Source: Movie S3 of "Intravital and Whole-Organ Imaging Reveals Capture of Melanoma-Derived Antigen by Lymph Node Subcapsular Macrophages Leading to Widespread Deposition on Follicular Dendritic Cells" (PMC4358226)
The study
The authors implant B16.F10 melanoma cells making a cytoplasmic tdTomato (tdTom) fusion protein in the mouse footpad. They use tdTom as a stand-in for tumour-derived antigen and study where it goes in draining lymph nodes and which cells meet it.

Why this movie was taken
It looks at B cells in the tumour-draining popliteal lymph node of a live, anaesthetised CX3CR1+/gfp mouse, by intravital two-photon microscopy. Red: tdTom signal. Green: GFP-expressing macrophages. Blue/cyan: naive B cells, labelled with CellTracker Blue and injected intravenously 24 h earlier. White lines are representative B cell tracks; white arrows mark macrophages for comparison. The file opens with a colour-key card, then a single panel. By the general methods, z-stacks (10-18 slices, 2-4 µm apart) were taken every 20 s for 20 min. The clock is in minutes and seconds and reads 20:00 in the last frame. Scale bar 30 µm. The exact day after tumour injection is not stated for this movie.

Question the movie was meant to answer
How do B cells behave around tdTom-positive structures in the draining node, and how does their movement compare with that of the macrophages?

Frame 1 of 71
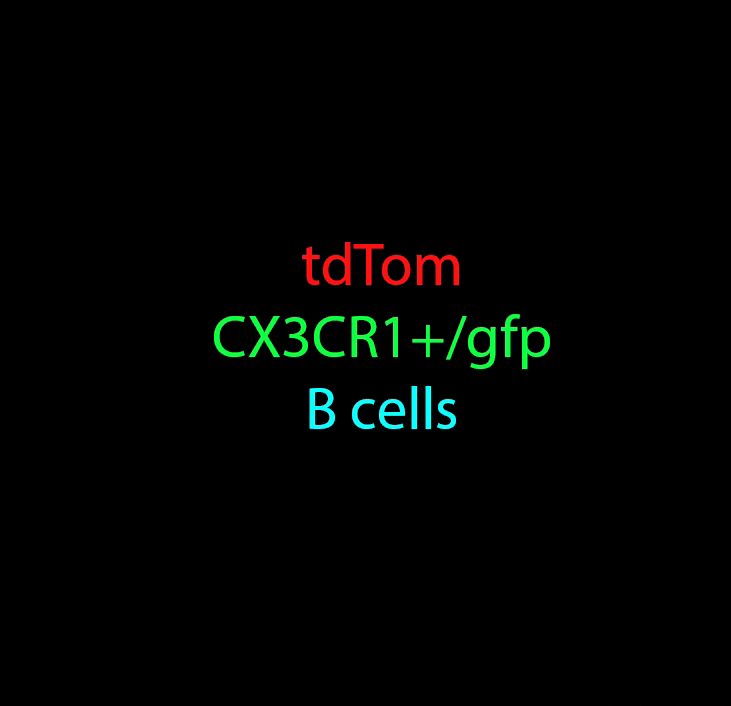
The system is a popliteal lymph node draining a footpad melanoma, where lymph can carry tumour-derived material toward resident phagocytes and lymphocytes. Lymph from the foot enters the subcapsular sinus. In other work, macrophages lining that sinus and the medulla capture particles and debris, and subcapsular macrophages can display antigen to B cells in the follicles beneath. Naive B cells enter from blood, are drawn to follicles largely by CXCL13 acting on CXCR5, and crawl there at several micrometres per minute, sampling surfaces with their antigen receptors.

Here tdTom reports tumour-derived protein, GFP from the Cx3cr1 locus marks macrophages (some dendritic cells and monocytes can also express it), and CellTracker Blue marks the transferred B cells, which have had 24 h to home. These B cells were not selected to recognise tdTom, so pausing beside it would not by itself prove antigen recognition. tdTom alone also cannot separate intact tumour cells from debris or protein taken up by a phagocyte.

The experiment asks whether B cells visit or linger at tdTom-positive structures, and how their motility compares with that of macrophages. This opening frame is only the marker key, so it shows no cells and the node's state cannot yet be judged.

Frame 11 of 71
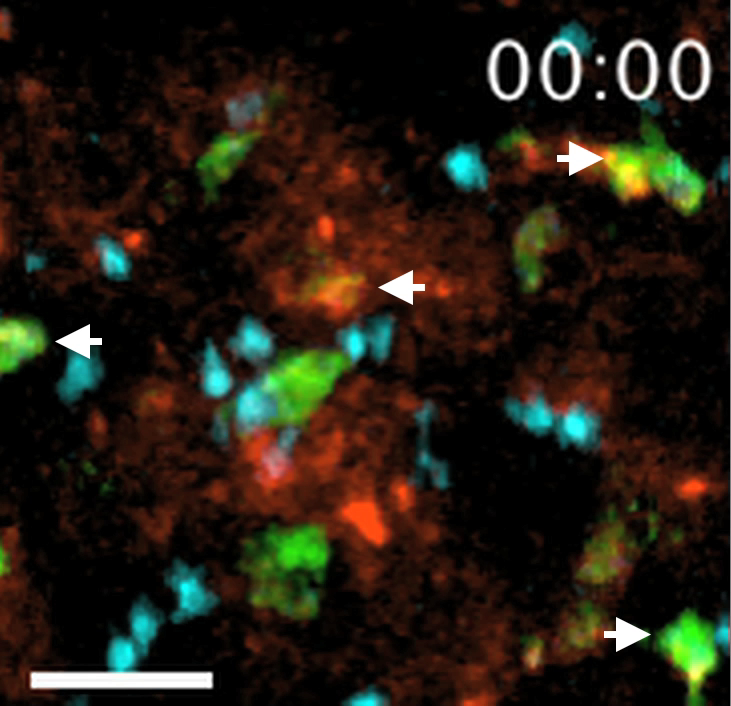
At the start of the recording, tumour-derived material is already in the node, and the transferred B cells have settled among the macrophages that hold some of it. tdTom overlaps GFP in several macrophages, most strongly in two of the arrowed ones, which fits uptake of tumour protein or debris, although a projected z-stack can also superimpose neighbours. Other tdTom lies outside GFP-positive cells, as compact bodies up to about 10 µm long, smaller than a typical whole melanoma cell and so probably fragments or material in GFP-negative phagocytes. The dim tdTom haze is patchy and leaves dark areas free, so it could be tumour protein held on a fine stromal network, such as the follicular dendritic cells that retain B16F10 antigen in other work (PMC8995528), or partly tissue autofluorescence.

Several B cells crowd around one large central macrophage that has little tdTom, while others lie apart from both. Most B cells are compact, about 5–8 µm across; one drawn-out profile may be a cell squeezing through the tissue, or two overlapping cells. Whether this crowding reflects lasting contact or passing traffic cannot be told from one time point.

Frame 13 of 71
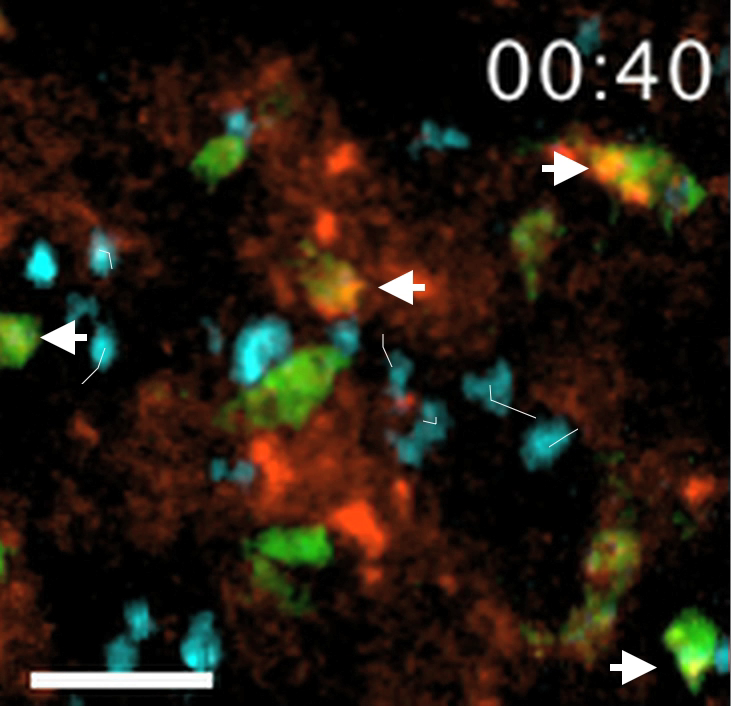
The B cells are crawling while the macrophages largely hold their positions, so the crowd around the central macrophage is at least partly passing traffic. The tracked B cells cover about 3–10 µm in 40 s, roughly 5–15 µm/min, and some turn sharply. That fits the searching walk of naive B cells known from other nodes. Around the central macrophage the neighbours have already rearranged, although some B cells still press against its upper flank.

Just below it, one B cell that overlapped a tdTom-positive body through 20 s now appears beside it, while the body stays in place. The contact was therefore brief, if it was a true contact and not two cells at different depths, and no obvious tdTom left with the B cell.

The macrophages move mainly by remodelling: one extends a thin process, and the one farther below draws its two-part outline into a flatter body. They are probably probing their surroundings from fixed sites, but 40 s is too short to rule out slow migration.

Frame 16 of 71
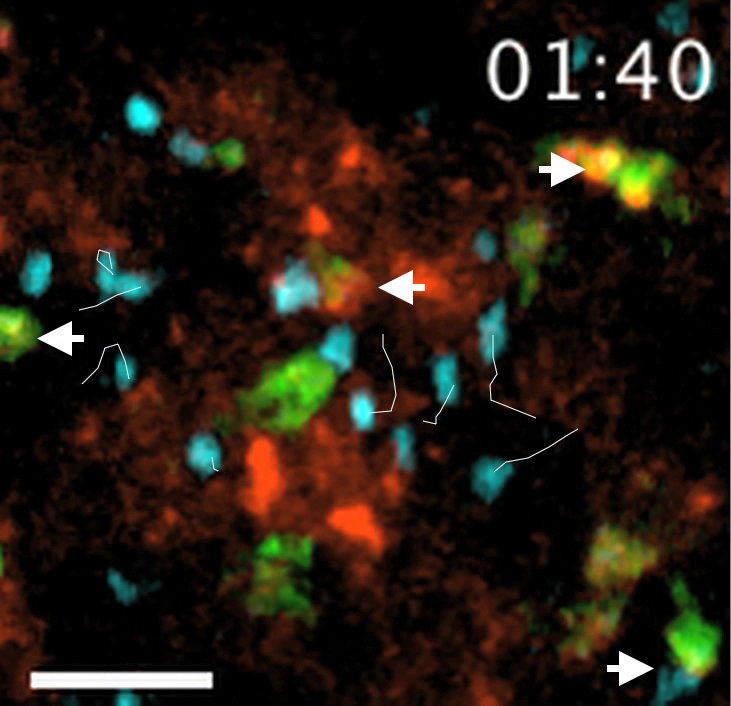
The B cells keep searching while the macrophages stay in place, and some B cells now move directly from one macrophage to another. The bright mass on the central macrophage's upper flank resolves into at least two B cells. One probably slides along the macrophage to its upper end, while the other crosses to the arrowed, tdTom-containing macrophage above and lies against it by 1:40. Another B cell passes around or over the arrowed macrophage at lower right, which meanwhile extends a process. Such brief, successive contacts fit antigen sampling, but crowded tissue would also produce them by chance.

The tracked B cells right of centre travel about 8–11 µm in this minute, some turning sharply. Two larger tdTom bodies below the central macrophage stay put, so B cell traffic does not visibly disperse them. A smaller one overlaps passing B cells at 1:00 and is gone by 1:20; pickup is possible, but it may simply have been pushed out of the imaged depth.

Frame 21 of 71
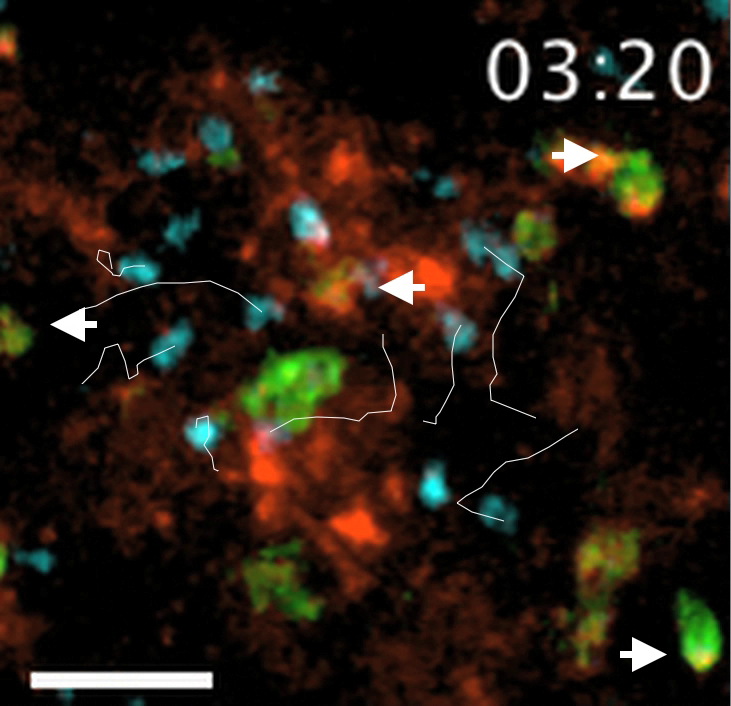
B cells now make longer contacts with macrophages and tdTom-positive material without settling there. One glides along the central macrophage's lower flank for over a minute, covering about 15 µm in 100 s, and by 3:20 overlaps the tip of the tdTom body below. It is probably using the macrophage surface as a track, perhaps sampling it on the way.

The B cell that lay against the arrowed macrophage above stays until about 2:20, then climbs to a small tdTom body and overlaps it at 3:00 and 3:20. This may be antigen contact or even pickup, but projected depth could mimic both, and the B cell has not yet carried tdTom away.

B cells differ in pace: one runs about 20 µm past the central macrophage, while another beside it shifts only a few micrometres. The macrophages again mostly reshape in place; the lower-right one draws in its process and becomes a smooth oval.

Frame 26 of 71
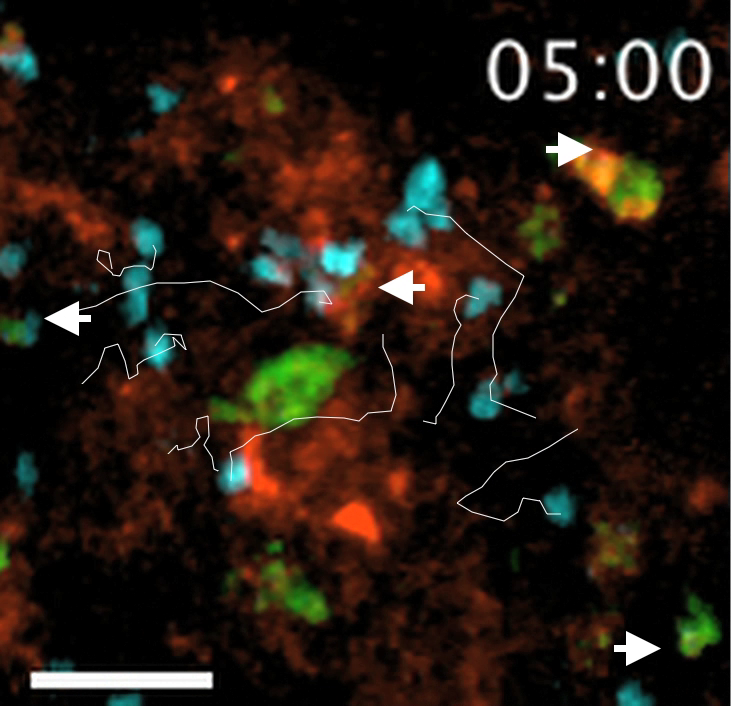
B cells now gather around the arrowed, tdTom-containing macrophage above the central one. A tracked B cell comes in from the left, reaches it by about 4:20, then nearly stops and doubles back over its surface. Others join, leaving about four B cells crowded there at 5:00. Slowing at an antigen-bearing macrophage could reflect adhesion or sampling of displayed material, but 40 s of hovering in naive cells is not evidence of specific recognition.

The B cell overlapping the small tdTom body lingers until at least 4:20, then shifts toward this macrophage, leaving most of the tdTom beside it near its earlier site. That weakens the pickup idea.

The B cell that followed the central macrophage's flank slides on along the tdTom body below, covering about 10 µm in 100 s. Meanwhile, the central macrophage extends a process from its lower end and the arrowed one narrows, both staying in place while untethered B cells nearby still cross 10–17 µm.

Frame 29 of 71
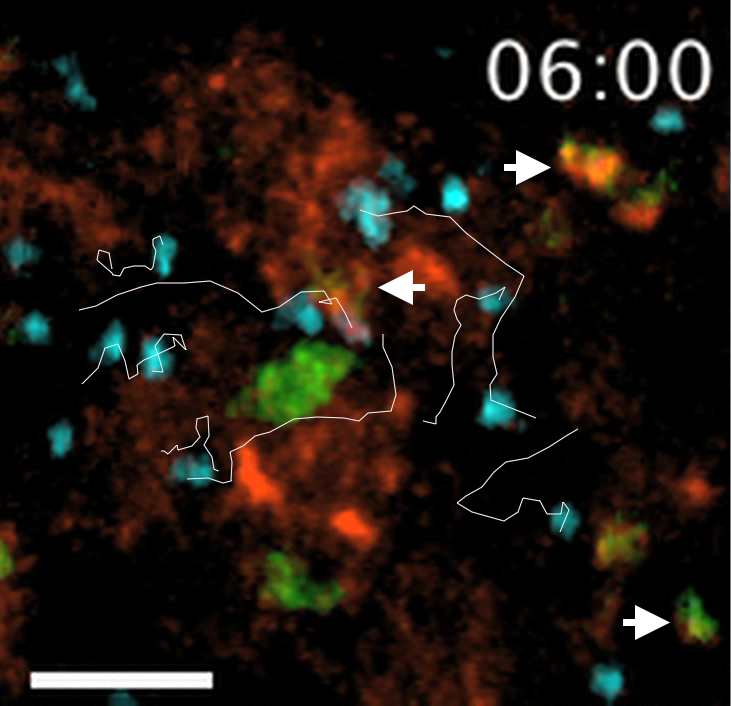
The B cells' stay at the arrowed, tdTom-containing macrophage proves temporary: the crowd of about four thins to one or two by 6:00, so this macrophage holds passing B cells for only a minute or two. The tracked B cell that doubled back there stretches out and slides about 5 µm along its lower side toward the central macrophage. tdTom overlaps this B cell as it moves, which could be picked-up material but may equally be macrophage processes above or below it.

The B cell that followed the tdTom body below lets go after 5:20 and crawls about 7 µm away, leaving the body in place and taking no obvious tdTom. Several B cells at right move only 1–3 µm without clear macrophage contact, so slowing does not require a visible antigen-bearing macrophage.

Not every macrophage stays in view. The arrowed one at the left edge, shrinking since the start, is reduced to a trace by 6:00 while a B cell lies against it, and the lower-right one also dwindles. They may be retracting, migrating or passing out of the imaged depth; the tdTom haze dims abruptly by 5:40, so a depth change could contribute. At upper right, the arrowed macrophage's tdTom-rich part separates from its GFP-rich neighbour, suggesting two adjoining macrophages, although a stretched cell remains possible. The central macrophage retracts its lower process without relocating.

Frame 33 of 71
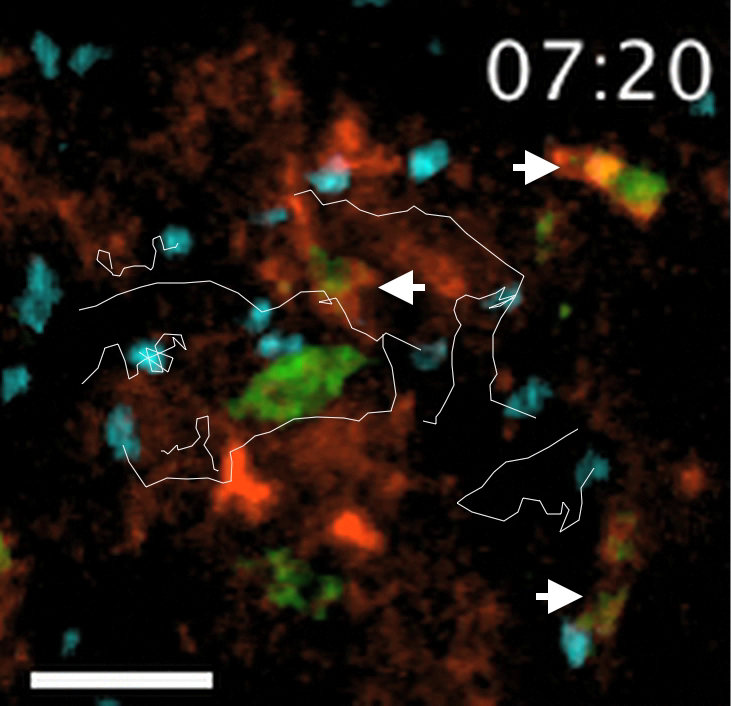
The B cells break their contacts and resume searching, so stays at antigen-bearing macrophages still last only minutes. The tracked B cell at the arrowed macrophage beside the central one slides off and ends about 12 µm away; its tdTom overlap fades as it separates, which argues against substantial pickup. Above, another tracked B cell overlaps tdTom at 6:40–7:00 but largely loses it by 7:20, while a neighbour remains overlapped, so contact or uptake there is unresolved.

One tracked B cell at left stays almost in place, its body shifting only about 1 µm between frames, well away from any GFP-positive macrophage, while a slow one at lower right resumes and covers about 12 µm. Pausing is probably part of normal stop-and-go searching.

The macrophage first arrowed at lower right fades away by 7:00, leaving the imaged volume or retracting. From 6:20 the arrow marks a different, tdTom-richer macrophage nearly 20 µm away, whose upper and lower parts join and whose lower tip meets a B cell by 7:00. The upper-right pair closes up again, so my suggestion of two adjoining macrophages is less secure. The tdTom body below the central macrophage reshapes with little movement, perhaps inside a living GFP-negative phagocyte.

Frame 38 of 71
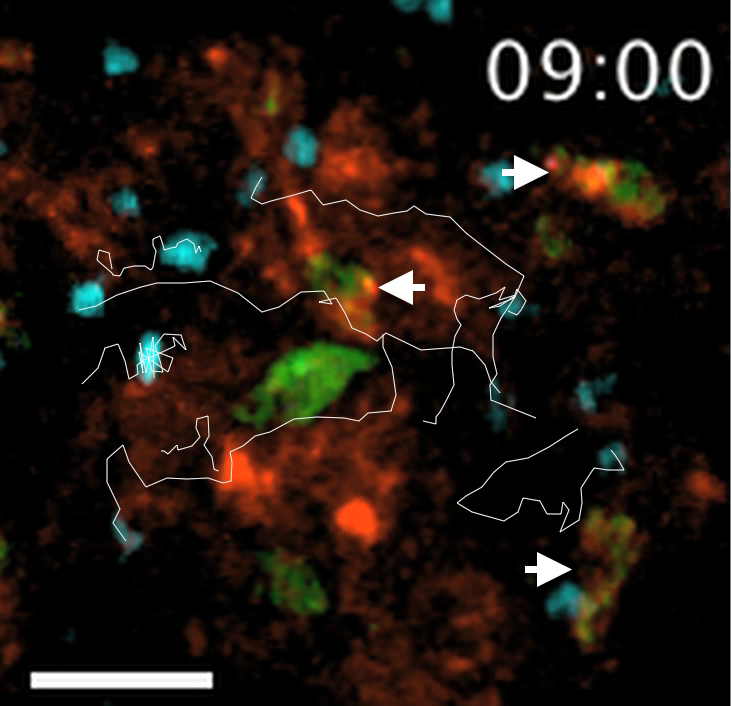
The B cells abandon contacts and form new ones while the remaining macrophages keep their sites. The B cell that earlier followed the central macrophage and the tdTom body continues away, travelling about 18 µm in 100 s without obvious tdTom. Two others leave the central macrophage's upper flank by 8:20; one stretches and moves toward a slow B cell, so B cells also meet each other.

Near the top, the B cell overlapping tdTom separates from it without visibly keeping the signal, weakening substantial uptake there. Yet the B cell at lower right remains beside the newly arrowed macrophage while shifting about 7 µm along it, probably crawling on its surface.

The tracked B cell at left still hovers away from any GFP-positive macrophage, with almost no net movement, supporting pausing that does not require one, though an unlabelled partner is possible. The newly arrowed lower-right macrophage shows its upper and lower GFP-positive parts joined into one tapered, tdTom-containing profile, so these are probably parts of a single cell. The macrophage below the tdTom bodies contracts from a branched outline into an oval, again reshaping rather than migrating.

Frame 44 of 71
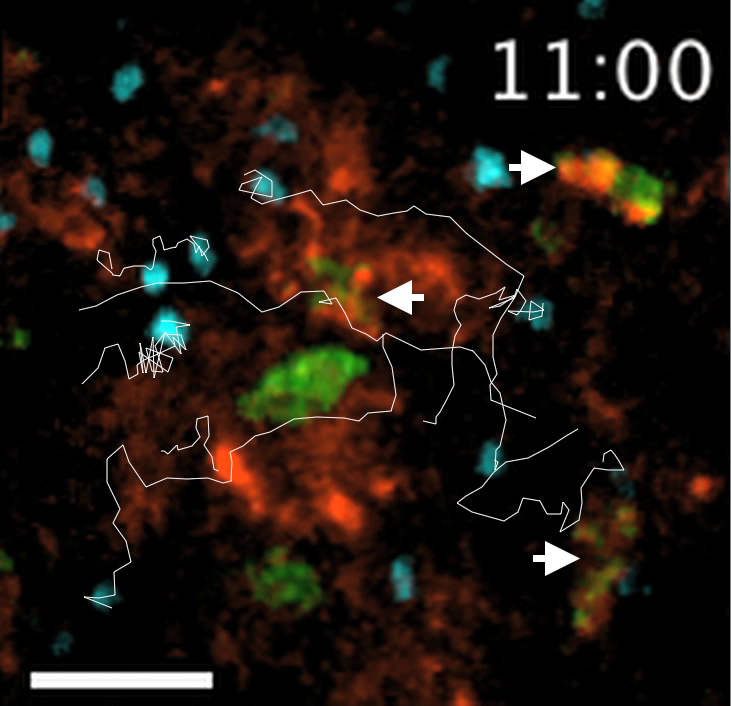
The B cells keep mixing brief encounters with pauses, but at lower right one stays in apparent contact with its arrowed macrophage for over three minutes. It creeps about 10 µm across that macrophage to the opposite side, probably crawling over its surface, and carries no obvious tdTom. This is mobile contact, perhaps sampling, rather than arrest.

The pair at left parts by 9:20, so their meeting was brief. The nearby jittering B cell shifts about 6 µm and pauses again, still not touching a GFP-positive macrophage. The B cell that earlier left the tdTom body wanders about 10 µm farther, then turns back.

The macrophages hold their sites. The central one barely changes, while its arrowed neighbour becomes dimmer and patchier, perhaps spreading or shifting in depth. Below, one tdTom body lengthens and the rounded one loses its compact form after 10:20. With no B cell visibly pushing on them, this favours living GFP-negative carriers over inert debris, though depth changes could contribute.

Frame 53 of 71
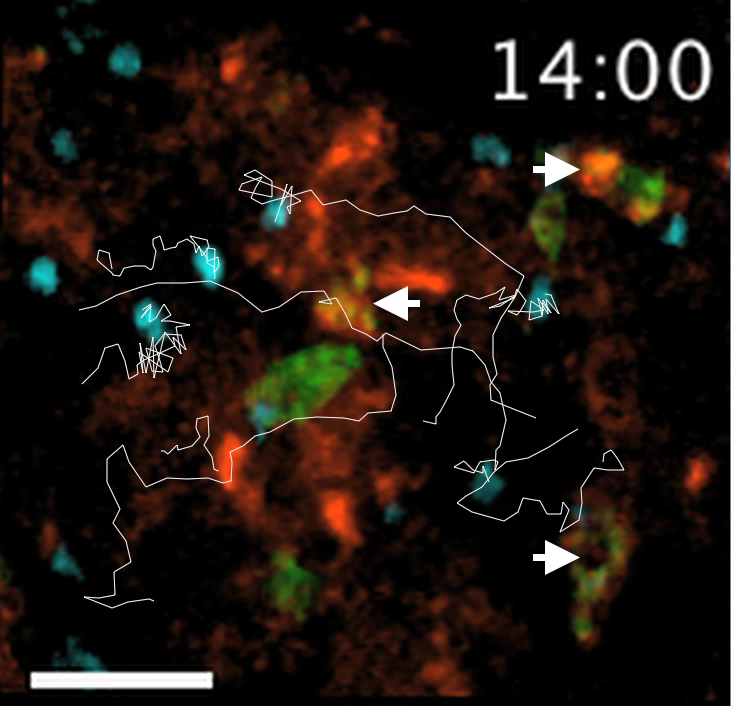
The tracked B cells mostly pause. Five still hover or make small excursions, ending only about 2–5 µm from where they were three minutes ago, whether or not a GFP-positive macrophage is beside them. The lower-left one fades out after 12:00, probably by leaving the imaged depth. An untracked neighbour still crawls about 11 µm in the first minute, then stalls near, not on, the rounded tdTom body, so the tissue still permits movement.

The long contact at the lower-right macrophage ends: its B cell departs by 12:00 without obvious tdTom. Another B cell, however, lies beside or over this macrophage's upper end, so its surface is still visited, and one overlaps the central macrophage's lower end at 14:00. At upper right, a B cell reaches the arrowed macrophage by 12:40, and its signal fades after 13:20, by depth or departure; another appears on the far side. The small macrophage beside this one, present but dim, brightens again by 14:00, probably by shifting in depth or spreading.

The macrophages keep their sites. The rounded tdTom body becomes compact again before lengthening, tdTom beside the central arrowed macrophage narrows into a rod, and the other tdTom body has crept about 7 µm from its early position. This fits slowly moving, living GFP-negative carriers, though depth shifts remain possible.

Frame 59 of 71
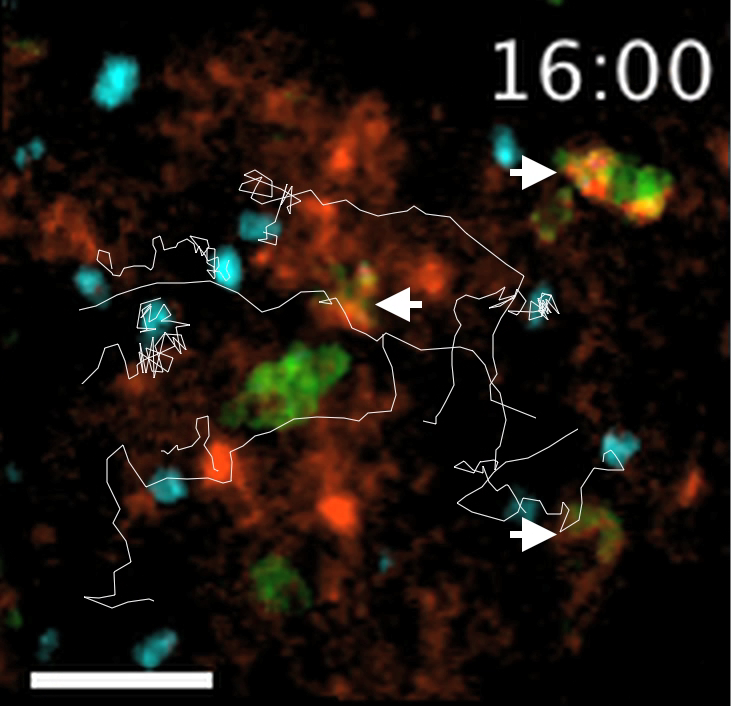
The B cells stay in stop-and-go searching, and slowing does not depend on a visible macrophage. The four tracked ones still present at left, centre and right shift only about 1–4 µm. An untracked one at far left pauses, runs about 8 µm between 14:40 and 15:20, then stops again, so cells in the same tissue switch modes.

At the lower-right macrophage, a B cell lies against the upper end until about 15:20, then climbs away, ending about 13 µm from where it began, with no obvious tdTom. Another drifts about 7 µm toward it. This fits brief sampling, with chance encounter still possible. At upper left, two B cells converge and their outlines merge by 15:40, probably contact or overlap in depth.

The macrophages hold their sites. The upper-right pair becomes one continuous profile with strong GFP–tdTom overlap, making a single antigen-laden macrophage more plausible. The lower-right one fades to its hooked upper part, by retraction or depth, and the tdTom rod beside the central arrowed macrophage rounds up.

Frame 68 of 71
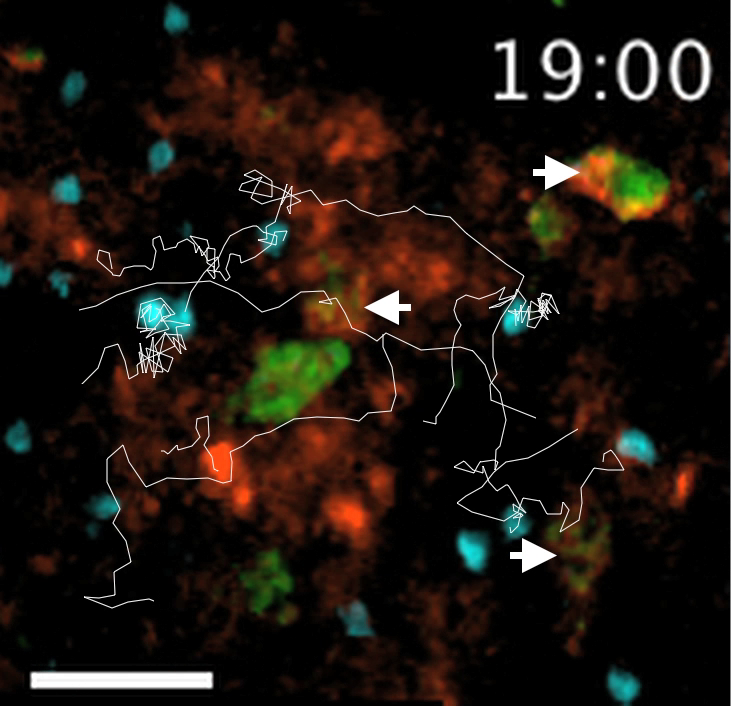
The B cells now mainly meet one another, while the macrophages stay at their posts. At left, two tracked B cells draw together by 16:40, overlap, and part again by 18:00. The tracks suggest they swapped sides: one passes over a small tdTom particle and moves on about 4 µm, leaving it near its site by 18:20, while the other runs to the slow B cell farther left and touches or overlaps it by 18:40. So crowding occurs without a visible macrophage, which weakens antigen display by GFP-positive cells as its sole cause, and close overlap with tdTom again ends without clear pickup.

The B cell that left the lower-right macrophage appears to climb another 13 µm, then doubles back by 19:00, probably a random-walk reversal. An untracked B cell travels about 14 µm from 17:00 to 19:00, slowing beside a tracked B cell that has barely moved. More B cells appear at upper left, by migration or entry into the imaged depth.

The lower-right macrophage regains a downward process, so its earlier fading was reversible. tdTom stays concentrated in the same macrophages and compact bodies, with no obvious transfer to B cells.

